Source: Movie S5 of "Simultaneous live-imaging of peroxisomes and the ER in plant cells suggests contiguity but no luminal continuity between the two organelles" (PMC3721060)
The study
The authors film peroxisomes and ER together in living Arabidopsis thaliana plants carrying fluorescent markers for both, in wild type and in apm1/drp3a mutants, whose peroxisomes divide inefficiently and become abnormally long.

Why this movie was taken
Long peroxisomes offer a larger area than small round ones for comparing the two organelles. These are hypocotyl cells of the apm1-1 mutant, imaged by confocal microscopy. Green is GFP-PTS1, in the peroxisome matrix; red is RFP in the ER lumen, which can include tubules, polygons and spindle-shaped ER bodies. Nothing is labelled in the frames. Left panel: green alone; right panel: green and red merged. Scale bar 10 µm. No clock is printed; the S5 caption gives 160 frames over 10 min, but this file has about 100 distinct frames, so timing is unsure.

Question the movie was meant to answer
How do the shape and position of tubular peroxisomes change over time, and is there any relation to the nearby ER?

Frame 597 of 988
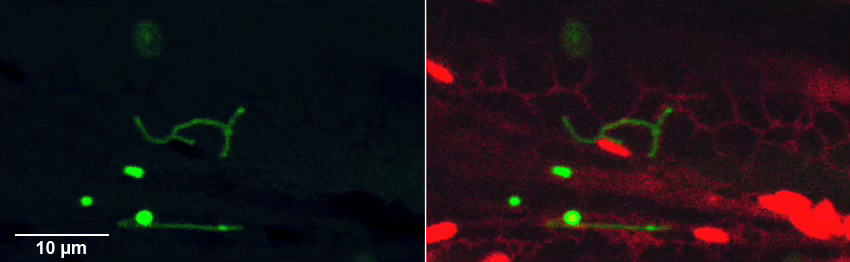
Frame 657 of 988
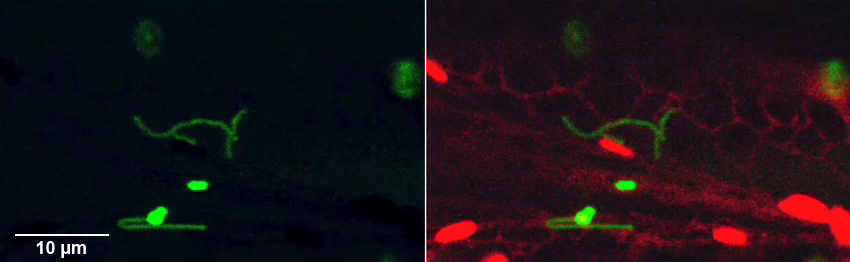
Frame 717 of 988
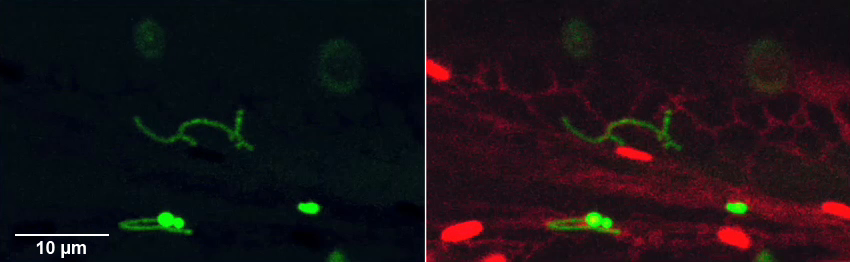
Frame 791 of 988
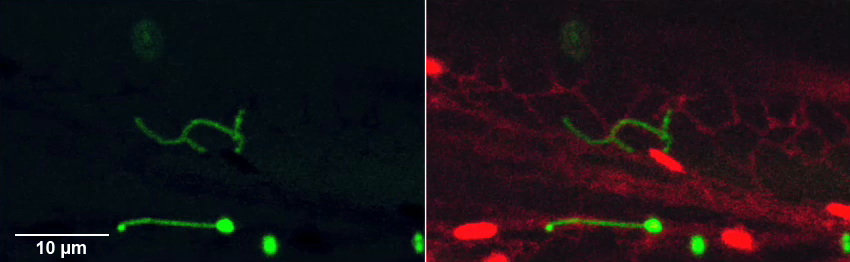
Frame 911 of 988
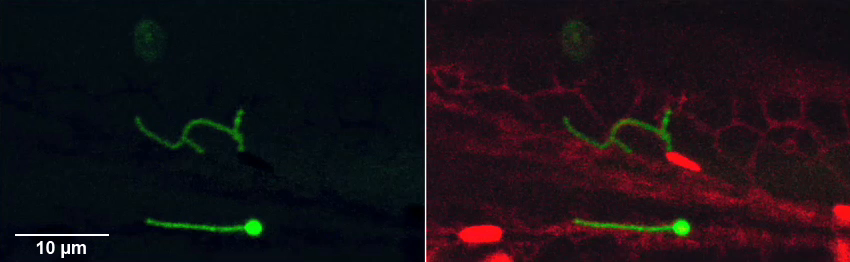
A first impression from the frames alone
An RFP-positive strand seems to lie inside the hairpin, a candidate for the peg. RFP along the thin limbs is unreadable, but the gap between them has little GFP. When the limbs bow apart (about 705-733) the close-up shows RFP between them, and after unfolding RFP remains beneath the tubule near the held end (791-874). Inference: the U-bend may be hooked around or running along an ER strand, a more specific peroxisome-ER relation than closeness to ER bodies. Blur from both limbs and the generally RFP-rich lane are serious alternatives.

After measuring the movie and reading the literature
ER fills peroxisome hairpin; peg remains unproven
The narrow space inside one folded, thread-like peroxisome does contain ER signal, but at about the level of the ER strip it already lies in, so this compressed movie cannot show whether an ER strand acts as a peg for the bend.

The decisive test, unmixing the raw channels, cannot be run: this movie offers only a compressed merge. What follows concerns one hairpin in one apm1 cell.

A long peroxisome in the lower part of the field folds into a hairpin, slides through its bend and straightens. The first reader saw ER signal between the limbs and proposed an ER strand as a peg for the bend.

The signal is there. In 18 of 19 measurable images the gap is redder than the dark ER polygon just below. Compression alone does not make it: the same green hairpin pasted on an ER-free background gives 29-34, against 49-103 observed. Optical bleed-through was not excluded.

A distinct strand is not shown. In the five best images, gap red differs from the lane left of the bend by -0.8 ± 6.9 and from the strip above by -1.0 ± 8.0. It exceeds both in 7 of 19 images, and in 3 of 8 within the window the reader named. The simplest reading is that the hairpin lies on the edge of an ER lane which shows through the gap.

Several measurements weaken that reading. Encoding lowers red between green limbs by about 15-20, so a modest excess could be hidden. The gap is slightly brighter than the strip above in 717-747. The same place was dim in 341-417. The lane control fits 717-747 only roughly and fails in 641-671; it could not have found a weak strand. The peg therefore remains undecided rather than refuted, though a strand running lengthwise between the limbs would not by itself catch a bend (inference).

The bend is held: its left edge stays within about 0.3 µm in 33 of 33 images from 401 to 881, then moves off. A red spot at the apex exceeds its flanks in 24 of 24 images from 537 to 881, and not consistently before or after. This could be a point of adhesion, but other lane positions are equally persistent, the bend was nearly fixed before the spot appeared, red also accompanies the moving tip in 6 of 6 images after release, and the position was chosen after looking. What holds the bend is untested; actin or plasma membrane are unlabelled.

Movie 3 has one second hairpin; its gap exceeds both sides in only 33% of 374 images, with an ER body confusing it. There is no clear repeat in 0 of 3 movies opened having one.

Fig 4C of the source paper shows this field but discusses only the upper tubule. The paper already reports ER-lined channels, apparent tethering and tubules surrounding ER. Only the fixed bend of the lower hairpin is left as an undescribed detail.

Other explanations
1. A distinct ER strand inside the hairpin (about 20%); that it acts as a peg is less likely (about 8%). For: real red in the gap, possible hidden excess, bright stretch near the blob in 717-731, bend fixed in 33 of 33 images. Against: no mean excess in displayed red; the bright stretch is away from the apex; the tail end stays at the same point for 7 images after unfolding (791-881), whereas a simple loop should slip free, although a curled tip could catch.
2. Adhesion to an ER spot at the apex as the cause of the fixed bend (about 30%; a separate question from the gap signal). For: spot in 24 of 24 images 537-881, absent from 897 when the tubule leaves; a green-only implant on uniform red gives no spot (68 v 69). Against: position chosen after looking; other places in the lane are also brighter than their flanks in every image (x 475-481 and 736-739, contrast 24-33); no spot in 371-521 although the bend was nearly fixed; red contrast is positive at the moving left tip in 6 of 6 images after release (+1 to +38), so bleed-through, lane edge or ER moving with the tip are possible; on a real lane the implant raised spot contrast slightly (about 9 to 14). Free right tips: 10 of 16 positive, mean about +3.
3. Codec or optical bleed-through produces most of the gap red (about 10%). Codec alone is argued against by 29-34 in the implant; optical bleed-through needs raw channels. The gap has less green yet more red than the limbs, but limb red is itself distorted.
4. Hold by actin, plasma membrane or another unlabelled structure: not testable here.

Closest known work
Nearest: PMC3721060 (source, opened). Same movie; ER-lined channels, wrapping round ER bodies and tubules, and tubules surrounding ER are reported. Left as new: only the lower hairpin with a bend held in one place, and the apex spot, in one event.
PMC8990311 (opened, passages): same group; ER mesh around tubular peroxisomes; no hairpin or peg in the passages read.
PMC4740372 (opened, passages): peroxule extension and retraction in tandem with neighbouring ER; no hairpin in those passages.
PMC10726010 (opened, passages): plastid-ER contact sites proposed for co-ordinated behaviour; different organelle.
PMC5499832 and PMC6307868 (not opened, search openings only): mammalian ER-peroxisome tethers.

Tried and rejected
First implant control discarded: its background contained a saturated ER body. The second still has saturated pixels in three of four backgrounds, fails to match 641-671, and is kept only as a rough guide. The automatic left-end tracker picked the wrong object in several images before 237, so it is used only from 401. Red on the limbs is unusable because compression carves black lines there. The Movie 3 test cannot separate ER lane from ER body. My earlier statement that an added strand 'would have been detected' was too strong and is withdrawn.

